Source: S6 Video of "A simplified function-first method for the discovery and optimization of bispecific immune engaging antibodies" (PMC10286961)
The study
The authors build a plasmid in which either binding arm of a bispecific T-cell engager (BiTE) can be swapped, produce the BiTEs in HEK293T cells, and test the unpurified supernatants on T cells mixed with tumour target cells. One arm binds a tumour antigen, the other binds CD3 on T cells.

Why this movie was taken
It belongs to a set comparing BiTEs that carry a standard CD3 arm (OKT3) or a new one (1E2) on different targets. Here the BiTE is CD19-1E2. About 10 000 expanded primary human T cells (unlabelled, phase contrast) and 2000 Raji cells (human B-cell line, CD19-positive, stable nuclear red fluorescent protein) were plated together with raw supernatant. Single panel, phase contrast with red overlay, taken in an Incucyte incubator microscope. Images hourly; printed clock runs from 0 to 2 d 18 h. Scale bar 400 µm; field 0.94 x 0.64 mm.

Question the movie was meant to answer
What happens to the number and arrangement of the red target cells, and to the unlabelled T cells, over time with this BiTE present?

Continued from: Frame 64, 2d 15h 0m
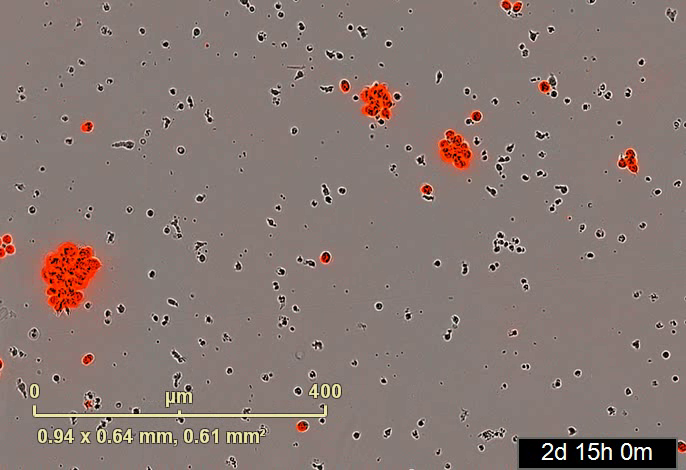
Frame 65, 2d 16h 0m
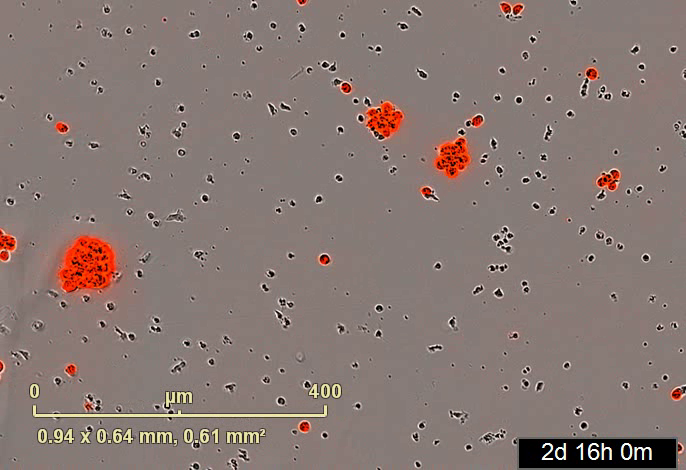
The largest Raji aggregate compacts after its apparent fusion. The lower lobe has been drawn in, shortening the mass from nearly 100 µm to about 85 µm, with only a small bump left. This revives the idea that adhesion between Raji pulls clumps toward a sphere, with the previous lobed shape a passing stage of merging. The spiky unlabelled cells have left its tip, and its label remains dense, so they caused no visible loss.

The strongest possible T-cell attack is now on the single below the right-of-centre mass: its labelled body looks smaller and tapered, with an elongated unlabelled cell pressed against it. A BiTE-bridged synapse with early death would fit, but overlap or a shape change could also explain it.

The right-hand group and the top-edge pair touch T cells yet stay bright. Labelled cells newly seen at the top and right edges are most likely arrivals. The unlabelled group right of centre holds together; T cells elsewhere remain dispersed.

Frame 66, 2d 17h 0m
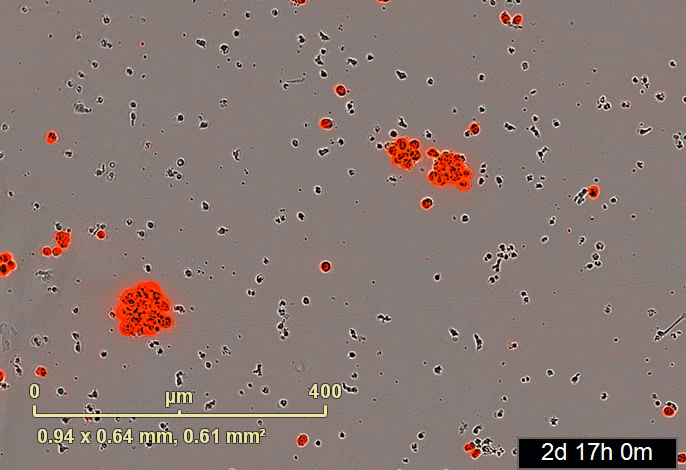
Raji still outlast their encounters with T cells. The single below the right-of-centre mass, my strongest candidate for attack, is round and bright again and free of its elongated partner. Its tapered shape therefore probably reflected overlap or temporary deformation, and I withdraw the suggestion of early death.

The huge mass has travelled about 100 µm as one piece. It keeps its dense label and stays compact, about 80 µm across and only slightly lobed, so the rounding after fusion has lasted. The upper cluster has shifted about 50 µm or more to lie almost against the right-of-centre mass, and a labelled cell sits in the gap: a probable fusion in progress. A small group and a single new near the left edge most likely drifted in.

The right-hand foursome is gone and one bright Raji with T cells lies near its place. Without labelled debris, displacement is likelier than killing. At the bottom edge, a newly seen Raji pair abuts a clump of unlabelled cells. Such a clump lay there an hour earlier without any Raji, so this contact probably began by drift; its label remains. Other T cells stay dispersed.

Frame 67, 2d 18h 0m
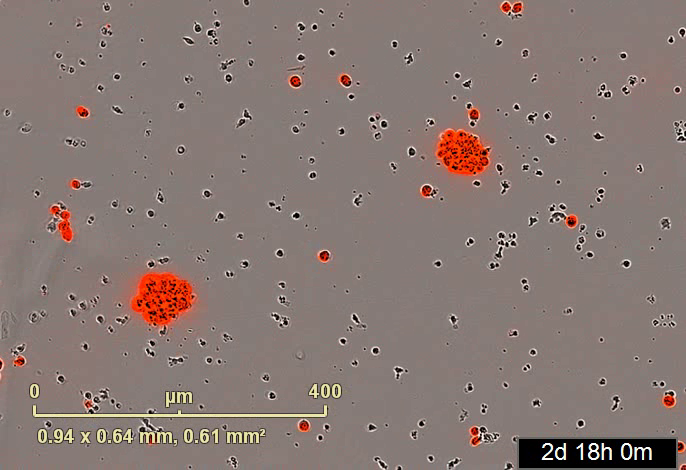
Raji end the movie as a surviving, aggregating population. The upper cluster and right-of-centre mass, nearly touching an hour ago, now form one compact body about 70 µm across, confirming the predicted fusion and supporting Raji adhesion as what rounds merged clumps. The huge mass stays densely labelled with one cell bulging from its side; the missing left-edge group may have joined it or drifted out.

T cells still make contacts. Unlabelled cells lie against the left-hand group, now a chain, and against several singles, whose labels stay bright, but few sit on the rims of the two large masses. Right of centre, about eight T cells remain knotted together without a labelled target. A weak label near the bottom is partly hidden by the printed scale and cannot be judged.

Over 66 h, Raji went from about a dozen scattered cells to large aggregates, through visible divisions plus drift. T cells rose to about one and a half times their first-day number around 1d 12h and have since fallen back, so any expansion was brief. Only the upper-right pair clearly faded beside attached unlabelled cells. Effective CD19-1E2 engagement is therefore not evident in this field, although rare killing and weak activation remain possible. Weak CD3 triggering, too little BiTE in the supernatant or poorly responsive T cells could explain this; the movie alone cannot separate them.

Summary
The BiTE should link CD19 on Raji to CD3 on T cells, forming synapses that kill Raji and make T cells cluster and multiply. Here Raji instead mostly survived and proliferated. About a dozen scattered Raji were present at 0 h. Single cells were replaced by close pairs between about 2 and 8 h, and pairs became foursomes by about 1d 1–2h, a cycle of roughly 15–18 h. Probable divisions continued into day 3. From about 1d 12h, weakly anchored Raji groups increasingly drifted, split and merged. A mass about 75 µm across entered between 2d 10h and 2d 11h and stayed bright. By 2d 18h two other groups had fused into a body about 70 µm across.

T cells touched Raji repeatedly, sometimes for hours, but most targets that could be followed stayed bright. The exception was an upper-right pair with small rounded unlabelled cells fixed around it: one Raji shrank by about 1d 3–6h, the other became speckled, and the group had lost over 60% of its label by 1d 16h. This fits killing but does not prove it. T cells rose to about one and a half times their first-day number near 1d 12h, then fell back; one knot of about eight formed from 2d 12h without a labelled target.

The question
The movie answers the question partly. Labelled Raji increased and rearranged from single cells (0 h) into small groups (1d 16h, 1d 22h), then large bright aggregates (2d 13h, 2d 18h). Over the first 24 h their labelled area grew about 1.9-fold, against 2.3- and 2.6-fold in the untargeted F269-1E2 and F269-OKT3 wells (S8, S7). Drift makes these rates rough, and most of the later rise here is a mass that drifted in.

T-cell behaviour separates the wells better. With CD19-OKT3 (S5), unlabelled cells pile onto Raji masses and form clusters, although large labelled masses remain at the end there too. With CD19-1E2, the rims of large masses stay nearly bare, as in both untargeted wells. Strong engagement is therefore not evident in this field; rare killing and weak activation are possible. The transient T-cell rise, also seen in S5, hints at some response but could partly be traffic, since counts in S8 also drift by about a third. The 1E2 arm is not simply inactive: with F269-1E2 (S4), U87vIII cells break up within about a day and T cells form large clusters. What remains open is low CD19-1E2 dose, poorer bridging in this pairing, resistance of Raji or unrepresentative sampling by a small field.

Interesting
1. Related Raji divided nearly together: one pair became three cells by 0d 23h and four by 1d 1h. Sisters probably inherit similar cycle timing, as reported for other lymphocytes (PMC2880079). Confidence is moderate; lineage tracking with a cell-cycle reporter would test it.

2. Merging Raji masses became lobed, then compacted within an hour or two, most clearly at 2d 15–16h and 2d 17–18h. Adhesion between Raji could drive this and might shield inner cells from T cells. Compaction is fairly secure, but the mechanism and shielding are guesses. Integrin blockade, Raji-only wells and confocal imaging of T-cell entry would test them.

3. Dying Raji kept label for many hours. The upper-right pair faded over more than half a day, and a speckled body at the lower left, beside the start of the scale bar, stayed labelled from 0 h to 2d 18h, often ringed by unlabelled cells. Label may thus outlast viability and delay a label-based killing readout, while a bright cell that vanishes in an hour has more likely moved. Shrinkage alone misleads: one compact Raji suspected of dying on day 1 kept its label for about 56 h until it drifted out. Confidence is moderate for persistence and low for T-cell recruitment. Caspase and membrane-integrity dyes, plus a T-cell label, would test this.

